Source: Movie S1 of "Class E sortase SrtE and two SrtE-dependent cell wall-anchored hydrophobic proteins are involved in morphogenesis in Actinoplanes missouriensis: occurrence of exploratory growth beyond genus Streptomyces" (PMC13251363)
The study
A. missouriensis is an actinomycete that grows as branched hyphae and forms spore-filled sporangia. Sortases are enzymes that attach certain surface proteins to the cell wall. The authors delete sortase genes and genes for candidate sortase substrates, then examine growth and development on agar.

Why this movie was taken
To follow colony growth of the wild type and a mutant lacking the class E sortase gene srtE (ΔsrtE) on nutrient-rich YBNM agar at 30°C. Mycelial suspensions were inoculated on the agar: ΔsrtE left, wild type right (layout stated for the matching figure). A Bacterial Growth Monitor measured 630 nm light transmission through the plate. Colours are a heatmap of optical density, from yellow (0) through green and blue to dark purple (0.50); higher values mean more light is blocked by cells. Sensor resolution is 100 × 100 µm; axis numbers are probably sensor pixels, but this is not stated. Frames are 4 h apart, from 0 to 240 h, with the time printed above.

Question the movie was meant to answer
How do the area, optical density and surface pattern of each strain's colony change over 10 days?

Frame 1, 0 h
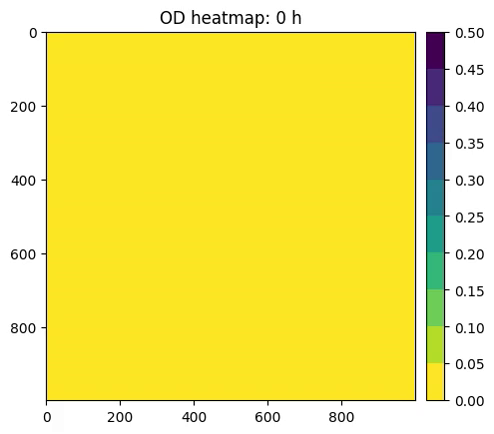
Two mycelial inocula of *Actinoplanes missouriensis*, ΔsrtE and wild type, sit on rich agar, and neither has yet built enough biomass to register: the whole plate reads in the lowest optical density bin, below 0.05. Cells were inoculated, so this means thin hyphal cover rather than absence, and if the readings are referenced to time zero, which is not stated, the inoculum would be subtracted too.

In actinomycetes generally, hyphae extend at their tips, where new wall is inserted, and branch behind them. Tip growth and branching at the margin widen a colony, while branching and layering behind it thicken the mycelium so that it blocks more 630 nm light. Area and optical density therefore report partly separate aspects of growth, although folding or altered hyphal packing could also change transmission.

Sortases cut secreted proteins at a C-terminal sorting motif and join them covalently to peptidoglycan precursors, which carry them into the wall. In *Streptomyces*, class E sortases anchor chaplins, the hydrophobic surface proteins that help hyphae rise into air. Losing SrtE here probably leaves some surface proteins unanchored, which could alter how hyphae adhere, pack or spread. The side-by-side colonies test whether that changes expansion, density or surface pattern; no strain difference is visible yet.

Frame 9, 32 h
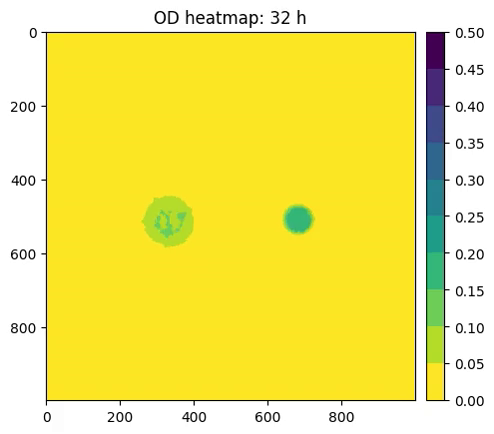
Each strain now puts its growth into a different shape: wild-type hyphae mostly thicken in place, while ΔsrtE mycelium spreads into a wide, thin sheet. Both began from similar footprints at 4 h, but by 32 h the mutant covers about 4.5 times its starting area, mostly at OD 0.05–0.10. The wild type expands to about 1.7 times its area as its interior climbs to 0.15–0.20, patchily at 20 h and evenly by 24 h.

Summed light-blocking is nearly equal in the two colonies until 24 h, so at first the mutant spreads a similar amount of material more widely; by 32 h it has about 1.5 times the wild-type total, which does not look like growth failure. If one axis unit is 100 µm, its margin advances about 130 µm/h against 35 for the wild type. *Streptomyces* tips extend at only about 6–8 µm/h (PMC3575473, PMC5207766), whereas exploring *Streptomyces* mycelium spreads at about 90 µm/h, perhaps by sliding (PMC5207766). Hyphae may therefore be sliding outward here, perhaps because unanchored surface proteins weaken adhesion or alter wetting, though these readings cannot show that.

From 24 h, ΔsrtE mycelium thickens in interior patches that enlarge and join into a broken ring, consistent with uneven layering or early wrinkling.

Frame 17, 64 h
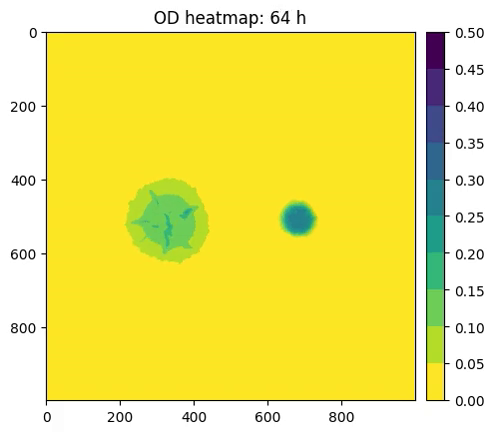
ΔsrtE mycelium keeps spreading at a nearly unchanged pace and now begins to ridge, while wild-type hyphae continue to build density within a compact colony. The mutant margin advances at roughly 135 µm/h on average (assuming 100 µm per axis unit), about five times the wild type, with only a slight easing after 56 h. The 0.10 OD contour at 64 h lies about where the mutant margin stood near 38 h, so hyphae seem to thicken behind the front with a lag of about a day. The centre fills last.

From about 36 h, points of denser mycelium project outward from the mutant's interior, two of them from the patches that thickened first. From about 48–52 h they and the central streak sharpen into radial ridges, mostly at OD 0.15–0.20. This favours wrinkling over the patchy layering I also considered: growth within a cohesive sheet probably compresses and buckles it, although locally faster growth could look similar.

The wild type stays smooth as its interior reaches 0.25–0.30, so this ridging does not simply follow high density.

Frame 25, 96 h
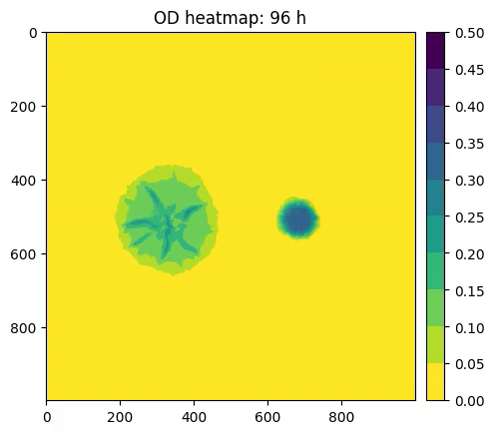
ΔsrtE mycelium now puts more of its growth into ridges, while its margin slows gradually and then, at the end of the interval, abruptly. Through 92 h the front eases from about 110 to 90 µm/h (same scale assumption) while the area added every 4 h stays constant; between 92 and 96 h it drops to about 55. The wild-type margin runs near 25–30 µm/h until 92 h and also roughly halves in that last step. The mutant's thin outer band narrows by about a quarter, so thickening behind the front gains on spreading. Greater drag on a larger sheet could explain the gradual slowing, but a drop shared by both colonies points to something common to the plate, such as nutrients.

From 68 to 76 h, mutant ridges extend and link at the centre. From about 80 h, a new spoke appears between older ones, and by 88 h small points ring the denser zone. Crests reach OD 0.20–0.25 while the outer mycelium between them stays at 0.10–0.15. New ridges filling gaps as the circumference grows fit a buckling sheet with a preferred fold spacing, though height is not measured. The densest crest stays about as far from the centre while the margin moves on, so the inner sheet probably does not slide outward as a whole.

The wild-type interior reaches 0.30–0.35, first along a looped central line at 76 h, then broadly by 84 h. It gains roughly one OD bin against two in the previous interval, so its thickening is probably slowing; it shows no radial ridges.

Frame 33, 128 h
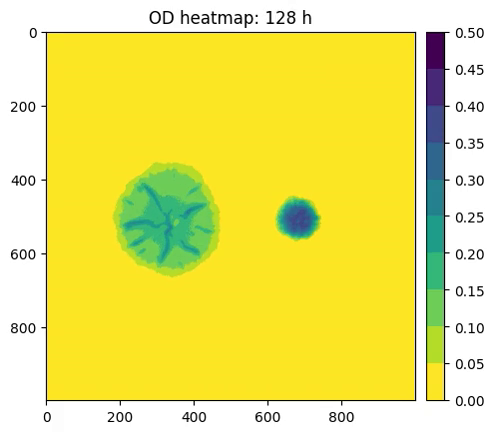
Both strains finish an abrupt, shared slowdown by 100 h, and their mycelia now mainly thicken within areas already covered. The ΔsrtE margin, at about 90 µm/h just before 92 h, is down to about 23 µm/h by 96–100 h (same scale assumption) and averages about 16 thereafter; the wild type falls from about 25 to about 5 µm/h in the same few hours. Because the small colony slows along with the large one, drag on a larger sheet does not explain this well; nutrient depletion, drying agar, a diffusible inhibitor or a change in plate conditions are likelier, though none is measured.

The mutant's thin rim narrows as mycelium behind it keeps thickening. Its centre fills to OD 0.15–0.20 between the spokes, except for one small thinner spot. Short, isolated ridges appear near the rim from about 104 h, several near points seen at 96 h, while the main spokes hold their places. Buckling therefore seems to start locally in the outer sheet too, so compression can continue after expansion slows.

Wild-type hyphae reach 0.35–0.40, first along irregular central lines by 108 h, then across a patchy core. These lines largely retrace those that led at 76 h, so they mark a lasting unevenness, either denser layering or faint surface relief, but not radial ridging.

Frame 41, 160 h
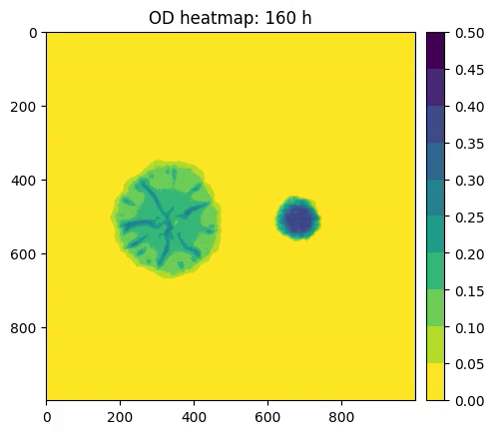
Both mycelia persist in slow growth, but ΔsrtE hyphae still remodel a broad sheet while the wild type mainly evens out its dense core. The mutant margin creeps on at about 15 µm/h (same scale assumption), so the slowdown has settled into a low rate rather than arrest; the wild type moves at about 5 µm/h. In proportion the two now expand almost equally, each gaining some 5–7% in area. This would fit hyphae living on nutrients that diffuse in slowly, though nutrient levels are not measured.

The mutant's OD 0.15–0.20 zone spreads outward between the spokes, and its thin central spot shrinks. The zone's scalloped edge reaches farthest along ridges, so thickening and folding remain linked, without showing which drives the other. Crests of the older spokes pass OD 0.25, while new ridge points keep appearing near the margin and some lengthen radially; the older spokes stay put. That extends the pattern of local buckling in the outer sheet.

The wild-type core becomes more uniformly 0.35–0.40 without a clear move into the next bin. Its central lines disappear as the mycelium around them enters the same bin, so the unevenness they marked may still be there.

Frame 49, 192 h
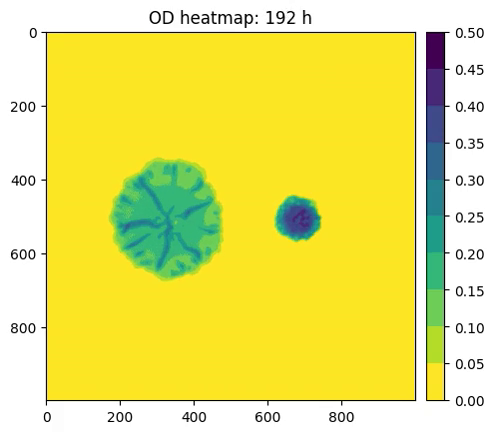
Both mycelia keep thickening largely in place, and the wild-type core shows lasting fine relief or uneven layering of its own, though no radial ridges. Its first specks of OD 0.40–0.45 appear by 176 h and join into irregular lines by 184 h, while its margin creeps at about 6 µm/h (same scale assumption). The lines retrace those that led when the core crossed 0.30 and 0.35, so the same hyphal regions have stayed denser, or raised, for more than four days, even when one OD bin hid them.

The ΔsrtE margin creeps out by roughly 17 µm/h and becomes more lobed. Its 0.15–0.20 zone spreads between the spokes and merges with short outer ridges, leaving thinner mycelium in separate pockets near the rim. Ridges multiply near the rim as the old spokes hold position, and the densest crest begins to pass OD 0.30, consistent with continued growth in a sheet that can no longer spread fast enough to relieve compression.

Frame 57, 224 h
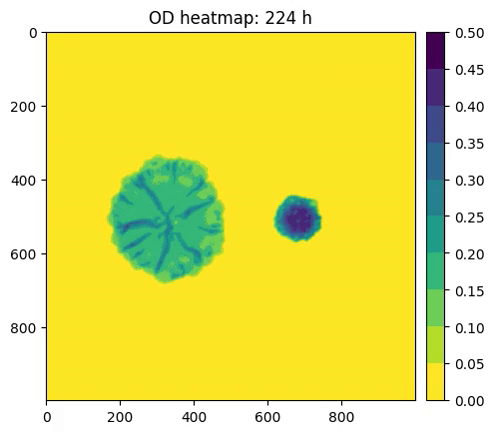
Both mycelia still accumulate light-blocking material, but ΔsrtE hyphae now mostly fill in the thin outer sheet, while the wild type concentrates further in its core. The mutant margin creeps on at roughly 19 µm/h (same scale assumption) and the wild-type edge at about 7 µm/h. In proportion they still expand alike, each gaining 7–8% in area, so the mutant's early spreading advantage is no longer widening.

Mutant mycelium at OD 0.15–0.20 now reaches close to the rim in most sectors. By 208 h it has split a large thin area around a short outer ridge into smaller pockets, which then shrink. Filling thus continues beside ridges, while old spokes keep their positions, probably because folds, once formed, are reinforced rather than rearranged.

The wild type's lines of OD 0.40–0.45 widen and merge into a broad core by about 220 h. Merging hides any relief within one OD bin, so fine folding remains possible but untested. Neither colony shows a broad loss of density, so there is no sign of large-scale lysis.

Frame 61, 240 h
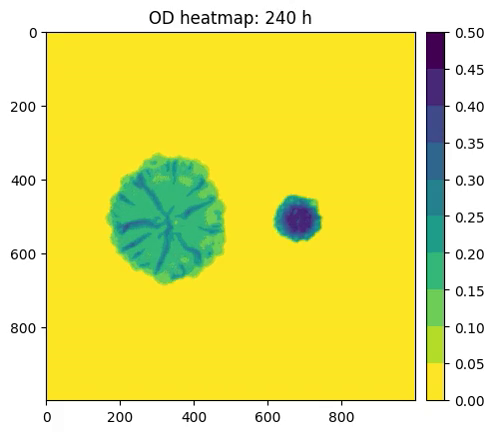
Both mycelia change little over these last 16 h, so each keeps the form it built earlier. ΔsrtE hyphae still extend slowly, with the margin creeping out by roughly 20 µm/h (same scale assumption), while thickening behind it nearly stalls: the thin pockets near the rim and the central spot mostly persist, and the spokes hold position. The wild-type margin moves at about 5 µm/h and its core stays at OD 0.40–0.45, with only slight filling.

By day 10 the mutant covers about six times the wild-type area at roughly 60% of its mean density. Its summed light-blocking is therefore nearly four times greater, so if OD tracks biomass, losing SrtE does not limit growth here. The wild type instead seems to restrain spreading and stack its mycelium. Probably SrtE-anchored surface proteins help hyphae hold to one another or to the agar. In *Staphylococcus aureus*, losing sortase A causes colony hyper-spreading through its unanchored adhesins (PMC3436756), and *Pseudomonas* biofilms buckle where they adhere weakly but stay flat where they adhere strongly (PMC9208754), so weaker adhesion could explain both the spread and the ridges; changed wettability remains possible. The movie identifies no substrate and cannot resolve sporangia.

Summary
*Actinoplanes missouriensis* builds a colony by extending hyphae at the margin and branching and layering them behind it; probably SrtE-anchored surface proteins help set the balance. Both mycelia are below detection at 0 h. By 32 h, ΔsrtE spreads as a thin sheet while the wild type thickens in place. The mutant front advances at about 130–135 µm/h to 64 h (assuming 100 µm per axis unit), roughly four to five times the wild type. Mutant mycelium forms dense projections from about 36 h that sharpen into radial ridges from about 50 h, most likely because a growing, cohesive sheet buckles under compression. The mutant eases to about 90 µm/h by 92 h; then both margins slow abruptly between 92 and 100 h, plausibly as nutrients run down. Both then creep outward in similar proportion. The mutant fills between its ridges and adds short ones near its rim. The wild type concentrates growth in its core, which passes OD 0.40 from 176 h. Neither mycelium shows broad loss of density by 240 h.

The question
The movie clearly shows how these two colonies differ, but only partly answers for the strains, with one colony each. ΔsrtE mycelium covers about five times the wild-type area at 64 h and six times from 96 to 240 h, so the difference in area is set before the shared slowdown. It stays thinner: mostly OD 0.05–0.15 at 64 h and 0.15–0.20 at 240 h, with crests at 0.20–0.35. The wild-type core rises from 0.25–0.30 at 64 h to 0.35–0.40 at 128 h and 0.40–0.45 at 240 h. By 240 h the mutant's mean density is about 60% of the wild type's and its summed light-blocking nearly four times greater. The mutant forms lasting radial ridges (64–240 h) and a lobed margin; the wild type forms none, only fine irregular central lines that recur in the same places (76, 108 and 184 h). Transmission cannot establish surface height, and the cause is not tested here.

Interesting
1. The ΔsrtE margin far outruns *Streptomyces* tip extension of about 6–8 µm/h (PMC3575473, PMC5207766) and is nearer the 90 µm/h of exploring *Streptomyces* (PMC5207766). Even the wild type, at 25–35 µm/h, exceeds that tip rate. Hyphae may slide outward because adhesion or wetting has changed; loss of sortase A likewise makes *S. aureus* colonies hyper-spread (PMC3436756). The densest crest stays at a fixed distance from the centre after about 64 h, so any sliding is probably confined to the outer sheet. Confidence is low to moderate, since the scale is assumed. Tracking beads and labelled tips at the margin, with contact-angle and adhesion measurements and a complemented strain, would separate sliding from faster tip growth.

2. Mutant ridges keep their positions while new ones arise in gaps near the rim. At 240 h about seven ridges cross a circle 6 mm from the centre and about thirteen to fifteen cross one at 13.5 mm, a spacing of roughly 5–7 mm at both, as expected if buckling has a preferred spacing and folds become reinforced. I am fairly sure of the pattern, less of the mechanism. Weak adhesion favours buckling in *Pseudomonas* biofilms (PMC9208754). Height profiling, cutting the sheet to release stress, and varying agar stiffness would test it.

3. Both colonies slow together within about 8 h, between 92 and 100 h, despite very different sizes: the mutant from about 90 to 23 µm/h, the wild type from about 25 to 5. That suggests a shared limit such as nutrients, drying, a diffusible inhibitor or a change in plate conditions. Confidence is high for the timing, low for the cause. Separate plates, deeper or richer agar, controlled humidity and spent-agar transfer could distinguish these.

